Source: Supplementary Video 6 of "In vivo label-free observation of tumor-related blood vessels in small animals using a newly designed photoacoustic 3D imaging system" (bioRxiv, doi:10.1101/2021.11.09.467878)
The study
The authors build a photoacoustic imager with a 512-channel hemispherical ultrasound detector. Pulsed laser light (797 nm, 30 Hz) is absorbed mainly by haemoglobin, and the resulting ultrasound is reconstructed into 3D images of blood vessels without contrast agent. They test it on targets, people, mice and rats.

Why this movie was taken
To try the movie mode on a tumour. The text points to a live mouse (apparently a BALB/c nude) under inhalation anaesthesia, lying supine, with a subcutaneous tumour on the back grown from a transplanted 4 mm block of 4T1 mouse breast tumour. The detector makes continuous small circular movements (3 mm diameter) and images are averaged 9 times. Left panel: Axial (X-Y); right panel: Sagittal (Z-Y), with "Inside the body" on the left and "Skin" on the right. The labels are not shown in the first frame. Colour appears to code depth: blue at the skin side, then green and yellow, red deepest. No clock or scale bar is visible; playback speed is not stated.

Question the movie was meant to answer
What can be seen of the vessels in and around the tumour over time, at different depths?

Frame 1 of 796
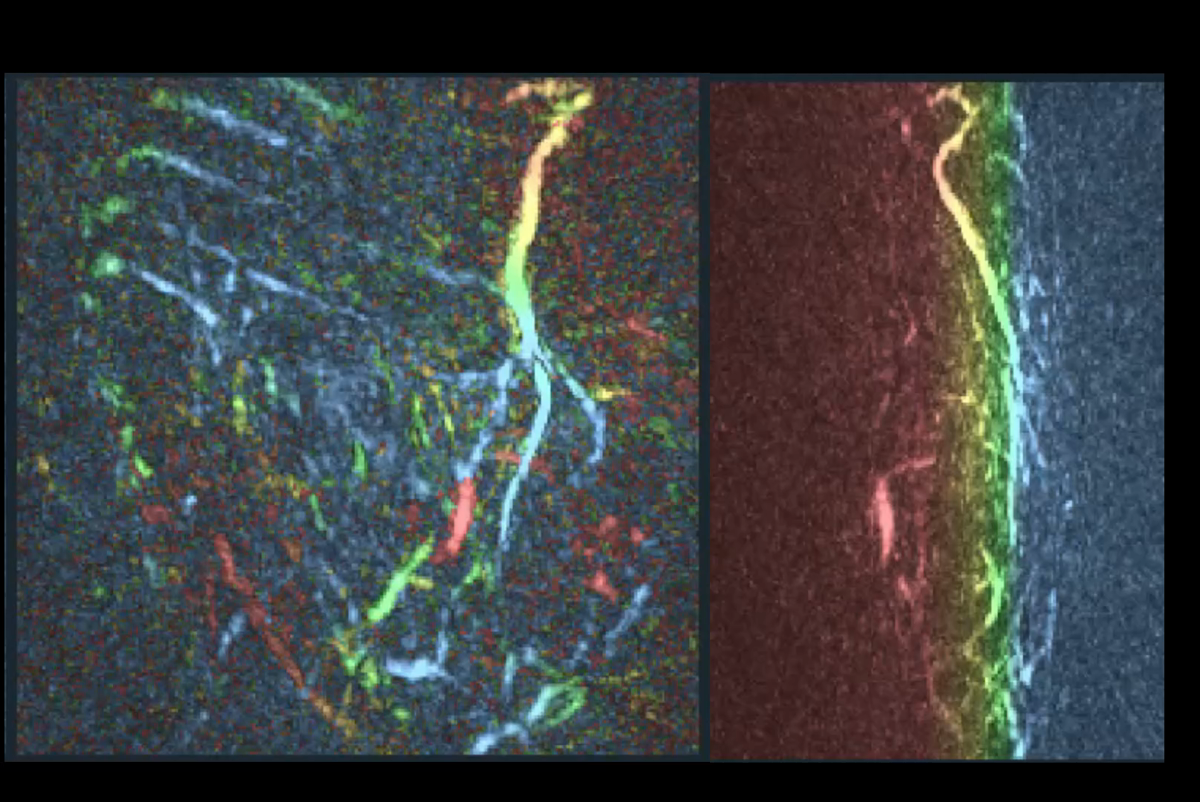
Red blood cells supply the contrast here: haemoglobin absorbs the pulses, so vessels appear while tumour cells and skin stay nearly dark. At 797 nm, oxygenated and deoxygenated haemoglobin absorb almost equally, so signal mainly reflects how much blood is present, not its oxygenation. Normally, arteries feed skin and subcutis through branching arterioles and capillaries, and veins drain them. In other work, 4T1 tumours release angiogenic factors such as VEGF, recruiting host vessels and sprouting irregular, leaky ones. The movie asks which of these vessels can be followed at each depth in a living animal.

At the start, host tissue is carrying blood through a well-filled trunk that rises obliquely from the subcutis toward the skin and splits into several narrower branches. It could be a feeding artery or a draining vein; one frame shows no flow direction. This frame shows no tumour margin, but in the source's Supplementary Video 5 the same network lies over a photograph of the animal: the trunk runs onto a dark reddish swelling, presumably the tumour, and its branches spread over it. The evenly spaced thin vessels to one side run from near the spine toward the flank, so they are probably segmental vessels of the skin and body wall. A thick segment appears to continue one shallow branch, but its depth code places it much deeper, so the two probably just overlap in projection.

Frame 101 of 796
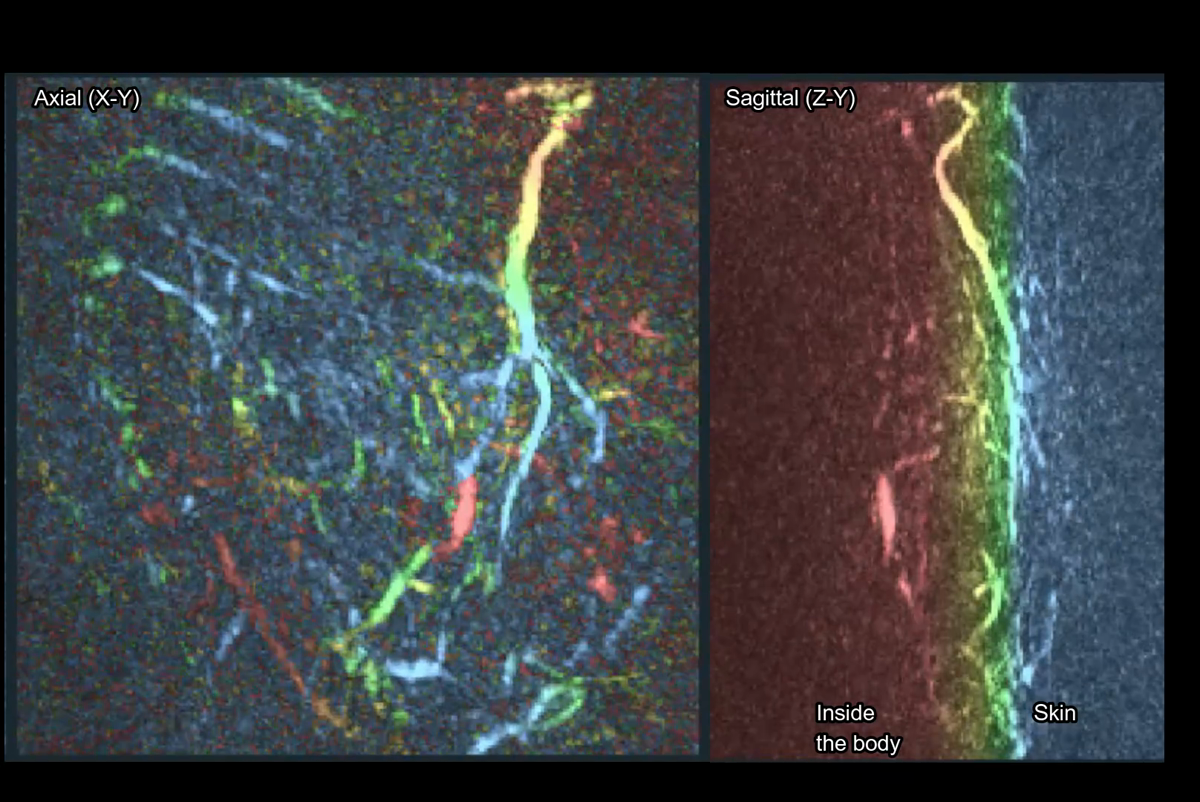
The vessels deep beneath the fork are swaying while those near the skin stay put. The thin "arm" beside the thick deep segment starts close to the segment, swings away by about frame 43, returns by about 81 and is leaving again at 101. Each swing carries it a little more than its own width. The segment itself rocks slightly along the depth axis, whereas the shallow branches shift by only about a tenth of their width. A moving animal or detector would shift all the vessels together, so the motion is probably local: deep tissue being pushed to and fro, for example by breathing, and carrying its vessels with it.

The large vessels otherwise stay full: the rising trunk keeps its calibre, course and branch points. This suggests stable blood volume under anaesthesia, but not constant flow, because moving red cells leave the signal unchanged while a vessel stays equally full. Heartbeat pulsation would be hard to see: averaging nine pulses at 30 Hz spans about 0.3 s, longer than a typical mouse heartbeat.

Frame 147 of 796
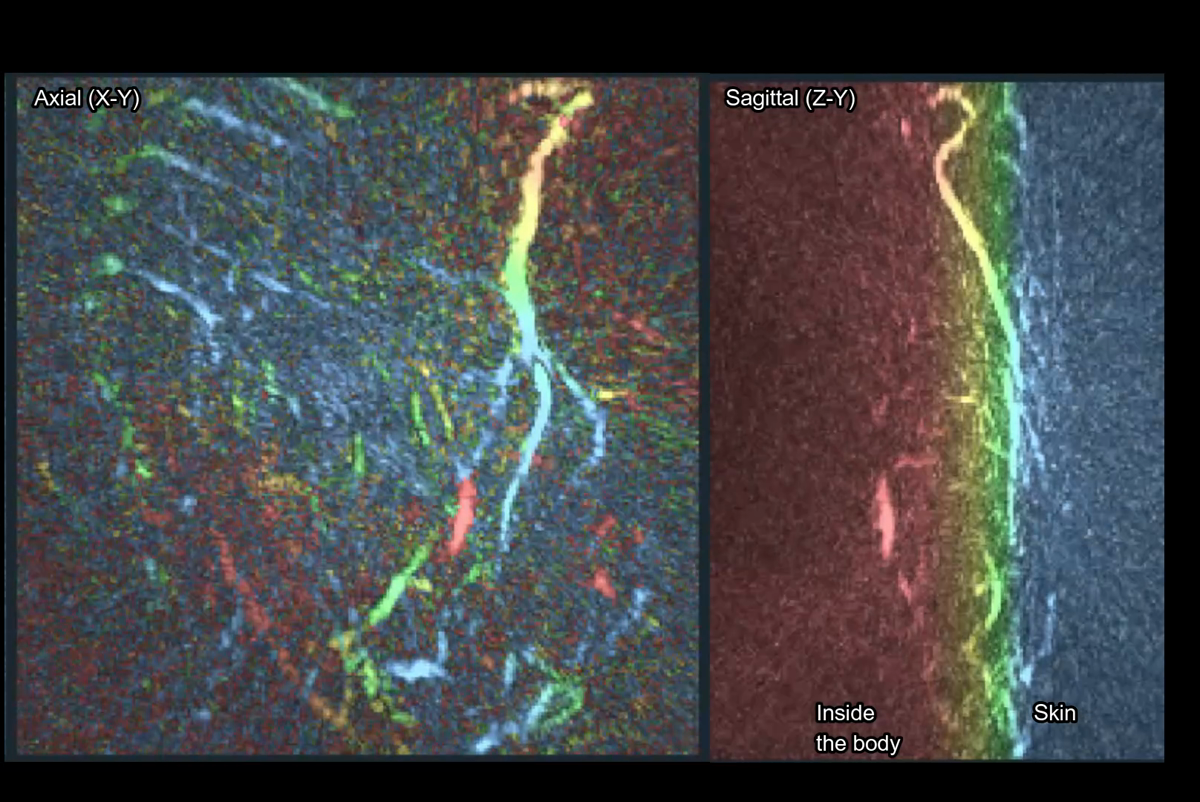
The deep "arm" continues its to-and-fro motion: it reaches the far end of its swing at about frame 119, then moves back toward the thick segment and is nearly there at 147. The trunk, its main branches and the thick segment keep their course and calibre, so no major vessel detectably loses its blood.

Late in the interval, finer vessels become harder to follow. The deep oblique vessel breaks into fragments, and the superficial vessel that reaches the trunk above its fork fades. Arteriolar constriction or a fall in perfusion could reduce the red cells in small vessels, but that is probably not the explanation here. Vessels at several depths weaken together while the background grows brighter, grainier and more streaked, so poorer detection is more likely than blood leaving them. The regular motion of the arm persists through this weak spell, which makes the arm more likely to be a real vessel.

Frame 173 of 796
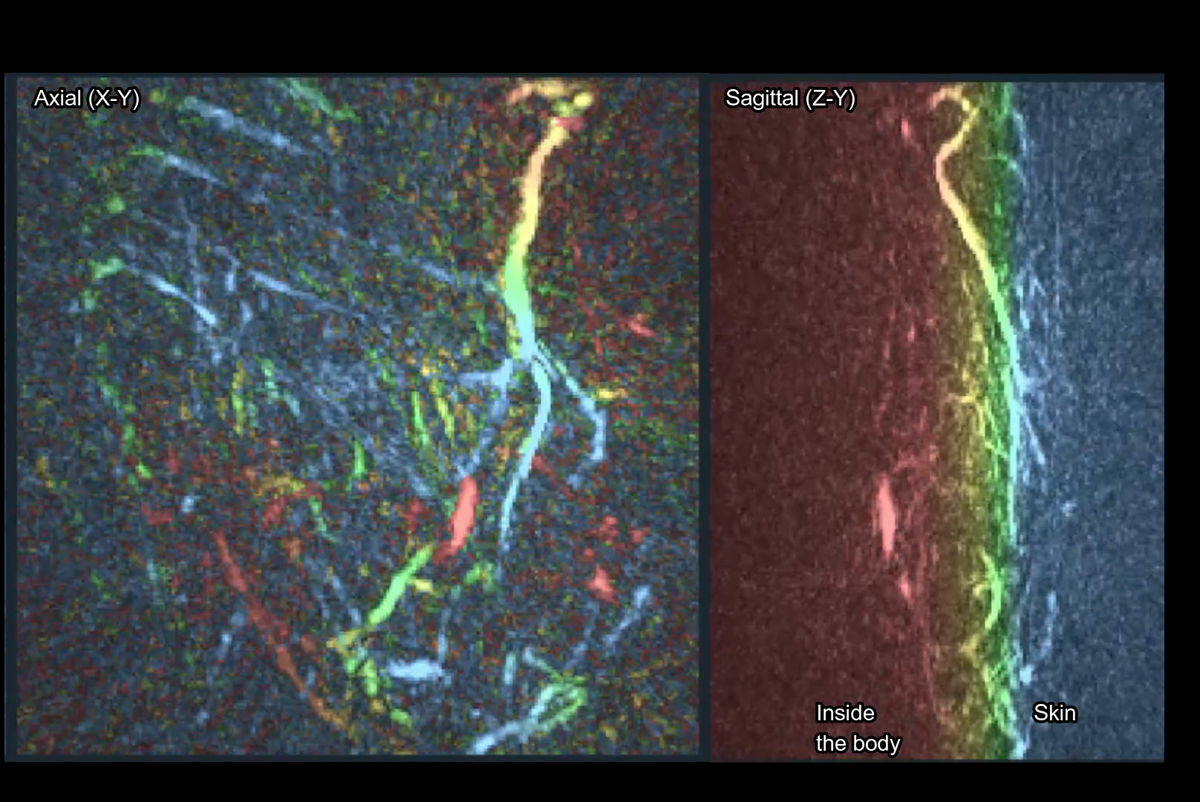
The deep "arm" turns at the end of its swing nearest the thick segment, at about frame 161, and starts out again. From above, a deep streak beneath the shallow branch moves with it, so the two views probably show one short vessel, separate from the segment.

Some fine vessels that had faded become traceable again, including the slender intermediate vessels beside the fork and a thin superficial one. Vasodilation could refill small vessels, but these reappear in their former positions as background streaking subsides, while the trunk and thick segment keep their calibre. Recovered detection is therefore the likelier cause. The deep oblique vessel hardly recovers in this short interval. It shifts to a shallower depth code toward one end, and a faint sagittal trace climbs skinward at the same level, so it probably rises through the tissue.

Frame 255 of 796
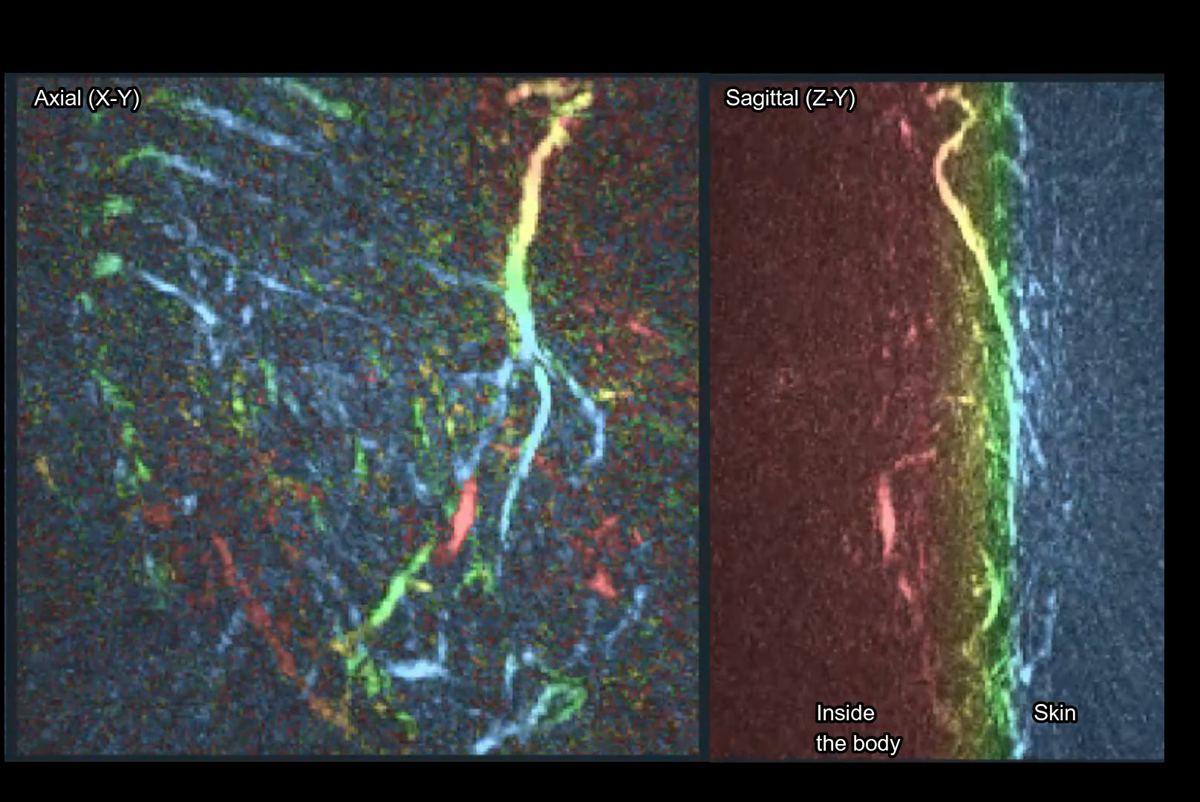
The deep vessels complete another cycle: the "arm" is farthest from the thick segment at about frame 195, closest at about 235, and on its way out at 255. The thick segment rocks slightly toward and away from the skin at the same rhythm, while the trunk keeps its calibre and the shallow branches barely move. Vasomotion would rhythmically change a vessel's calibre; here a whole vessel changes position, so passive displacement by surrounding tissue is likelier. Faint vessels elsewhere vary without a lasting trend, so there is no sign of sustained constriction or new perfusion. New vessel growth would not be expected in such a recording, since in other tumours sprouting takes hours to days.

The arm seems to join the thick segment in the sagittal view. From above, however, the matching streak crosses beneath the shallow branch, and its depth code becomes deeper away from the segment. This favours a separate vessel that overlaps it in projection, though a faint, undetected link is still possible.

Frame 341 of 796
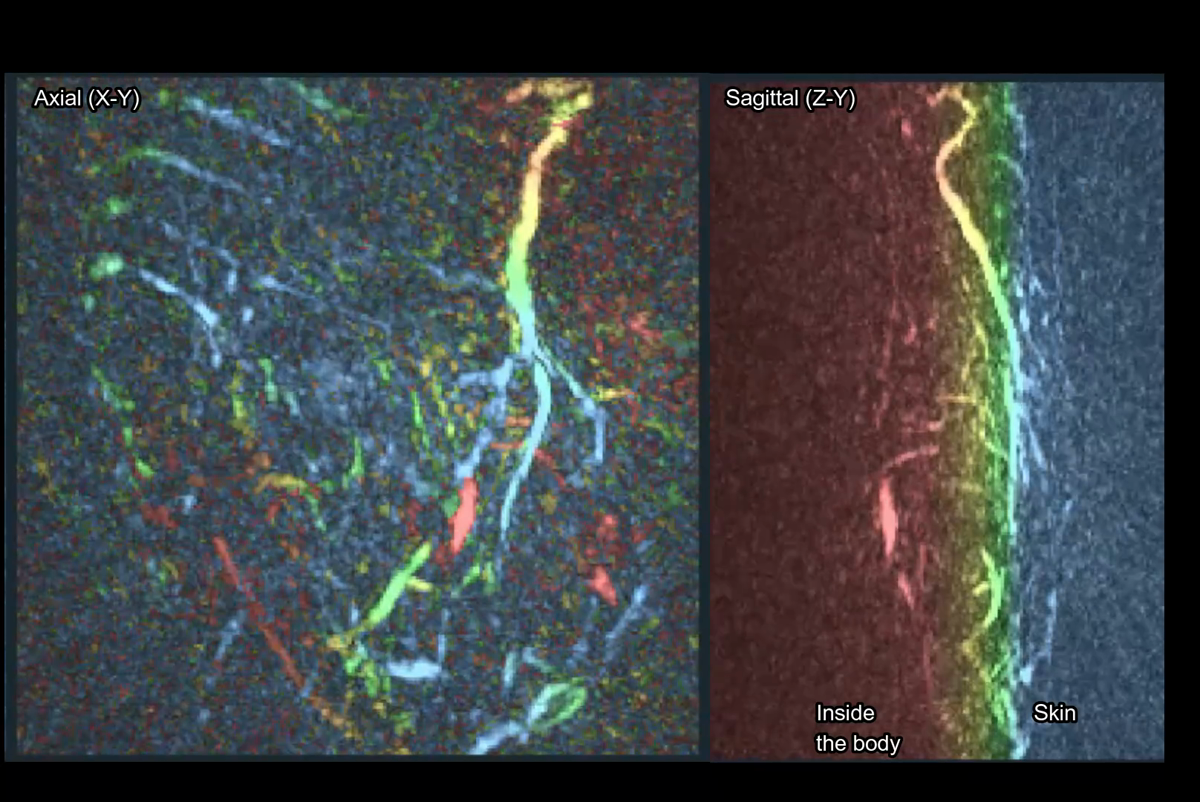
The deep "arm" swings out by about frame 269, in by about 305 and out again by 339, so it makes nearly one more cycle. Its fuller curve at 341 is the far end of the swing, where it moves slowest and images most sharply. From above, the matching streak starts under the gap between two shallow branches and deepens as it passes beneath one of them, away from the thick segment. This strengthens the case for a separate vessel that only overlaps the segment in the side view.

A second short streak runs nearly parallel, with a matching sagittal trace just above the arm. It travels with the arm at a nearly fixed distance, dimming mid-swing and brightening near the turns. Much of its coming and going therefore probably reflects motion smearing a faint vessel across the averaged pulses, rather than intermittent filling with red cells. It could be a neighbouring vessel in the same moving tissue or a reconstruction echo of the arm, since either would move in step. The trunk, its fork and the thick segment hold their calibre, with no sustained gain or loss of blood.

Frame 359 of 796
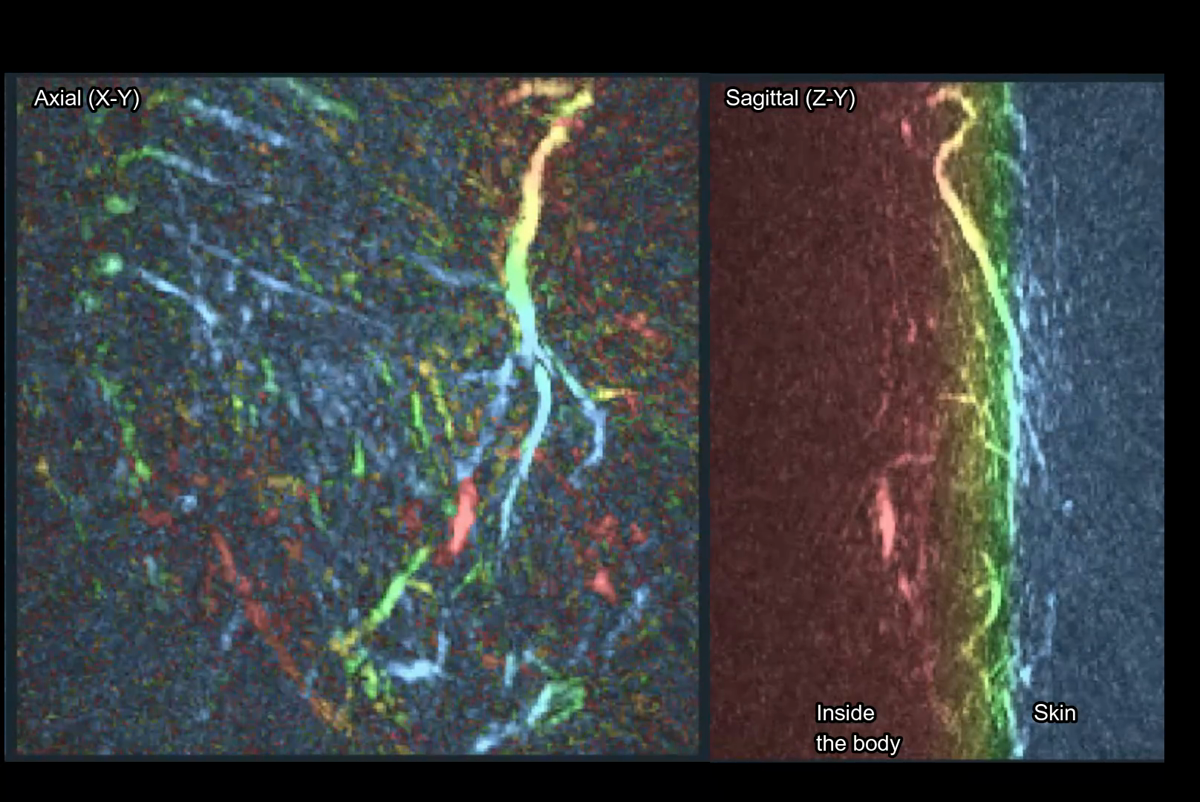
The deep "arm" is in mid-swing, moving back toward the thick segment by nearly its own width. It and the second streak dim as they travel. A fall in red-cell content could dim them too, but the arm is weakest whenever it moves fastest, so smearing within each averaged image is the likelier cause.

The main vessels keep their blood: the trunk, its fork and the shallow branches hold course and calibre. The deep oblique vessel looks slightly broader and more beaded for a moment, a change too small and brief to read as dilation.

Several superficial vessels become easier to trace, including a long thin one and a short one reaching the trunk just above its fork. Blood shifting from deep tissue to skin could produce this pattern, but the deep dimming is explained by movement and the trunk is steady, so altered detection is likelier. The short vessel's depth code is shallower than the trunk's where they meet, so it may cross over rather than join it.

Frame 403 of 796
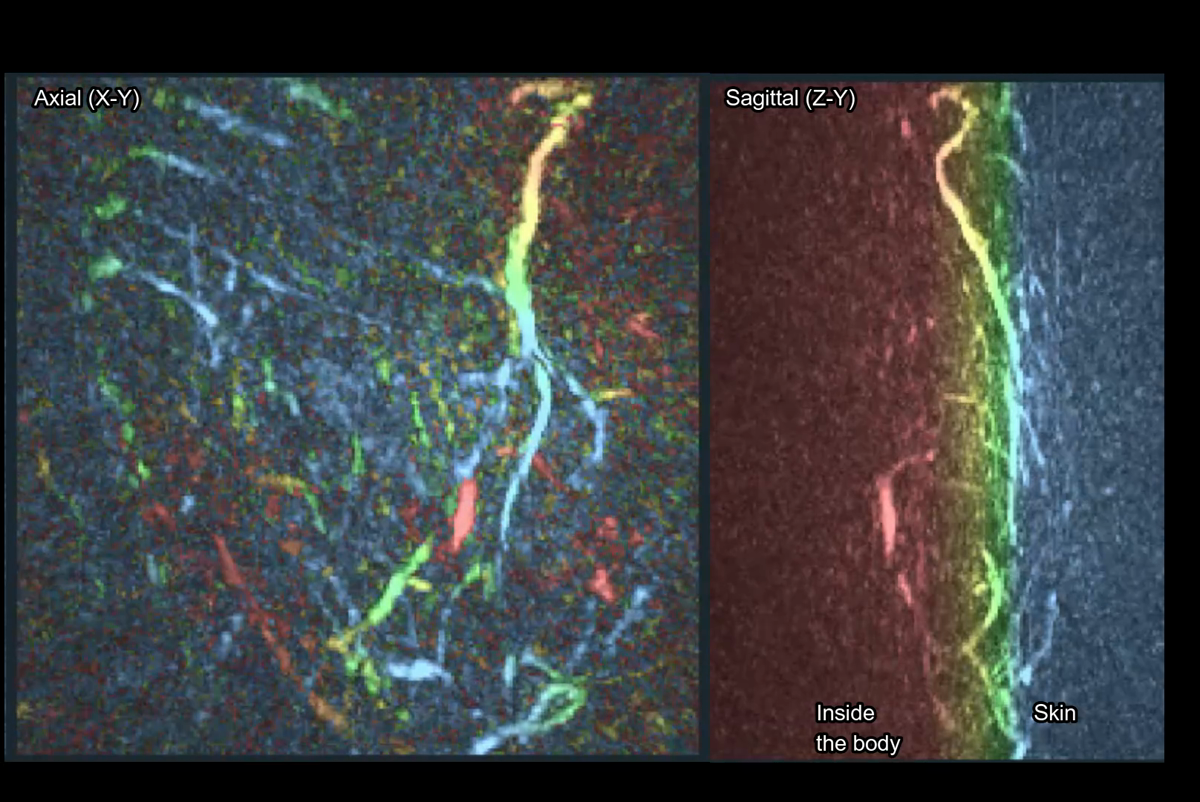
The deep "arm" reaches the end of its swing nearest the thick segment at about frame 383 and starts outward by 403, with the second streak moving alongside it. The segment rocks slightly in depth at the same rhythm, so the displacement reaches neighbouring deep tissue. The trunk and its fork keep their calibre.

The deep oblique vessel is again a thin line, and its sagittal trace rising toward the skin supports the idea that it climbs through the tissue. Skin-side vessels change in both directions: the one reaching the trunk above the fork strengthens, while the long thin one and the outer branch's tip weaken. Such mixed changes do not support blood moving as a whole between deep tissue and skin.

The superficial vessel reaching the trunk is longer than it seemed, with a faint course continuing well away from it. Near the looped vessel, a thin oblique vessel matches a sagittal curve outside the trunk's depth, so it probably lies in the dermis.

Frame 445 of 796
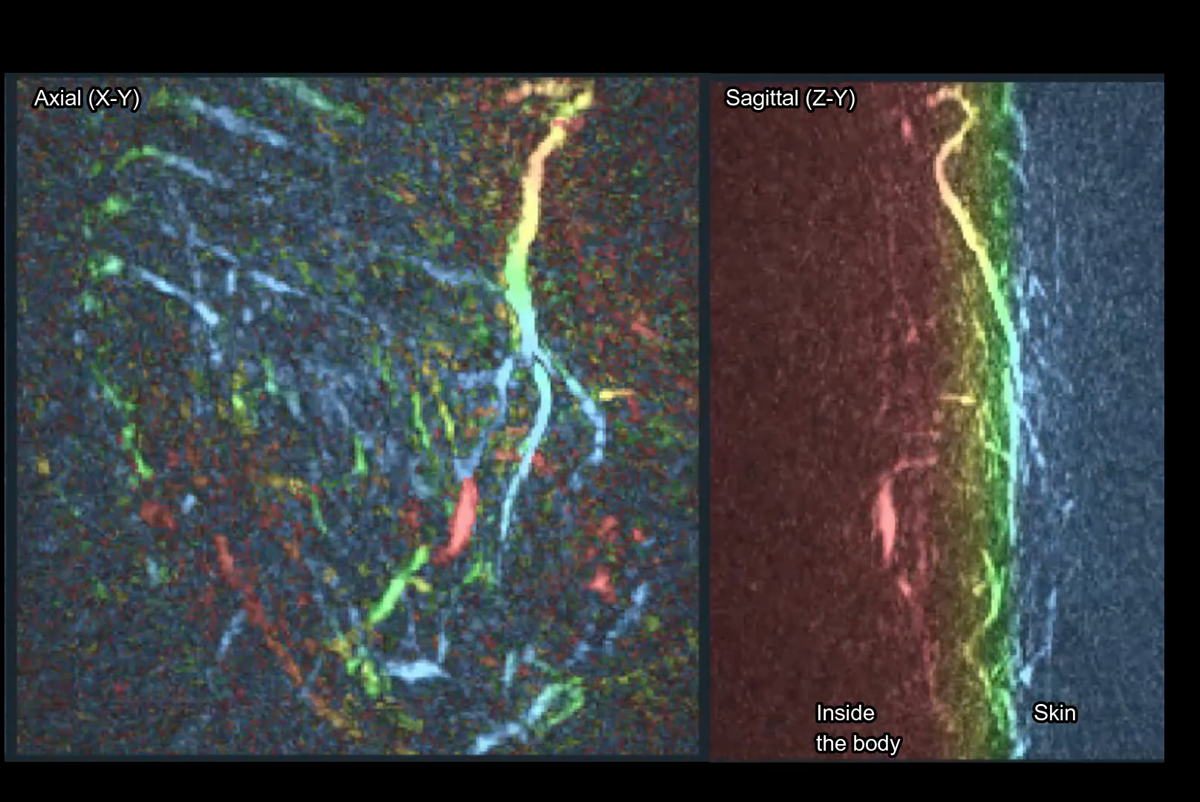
The deep "arm" and its neighbour swing out together to about frame 420, fade in mid-swing, and reappear closer to the thick segment by 445. The main vessels stay filled, with the trunk, its fork and the segment unchanged in calibre.

Beside the fork, two slender vessels of intermediate depth run nearly parallel, and the one nearer the trunk becomes more continuous. A short vessel near the outer shallow branch sharpens in both views. Its sagittal trace runs mainly across the tissue layers, so it probably carries blood between deeper and shallower levels; no junction with the branch is resolved. The deep oblique vessel brightens and then fades, so these gains are not part of a general change in perfusion.

The streaks beneath the shallow branches now look like a stack of short, near-parallel lines. Parallel small vessels in the same moving tissue could produce this, but the repetition makes a reconstruction echo harder to dismiss.

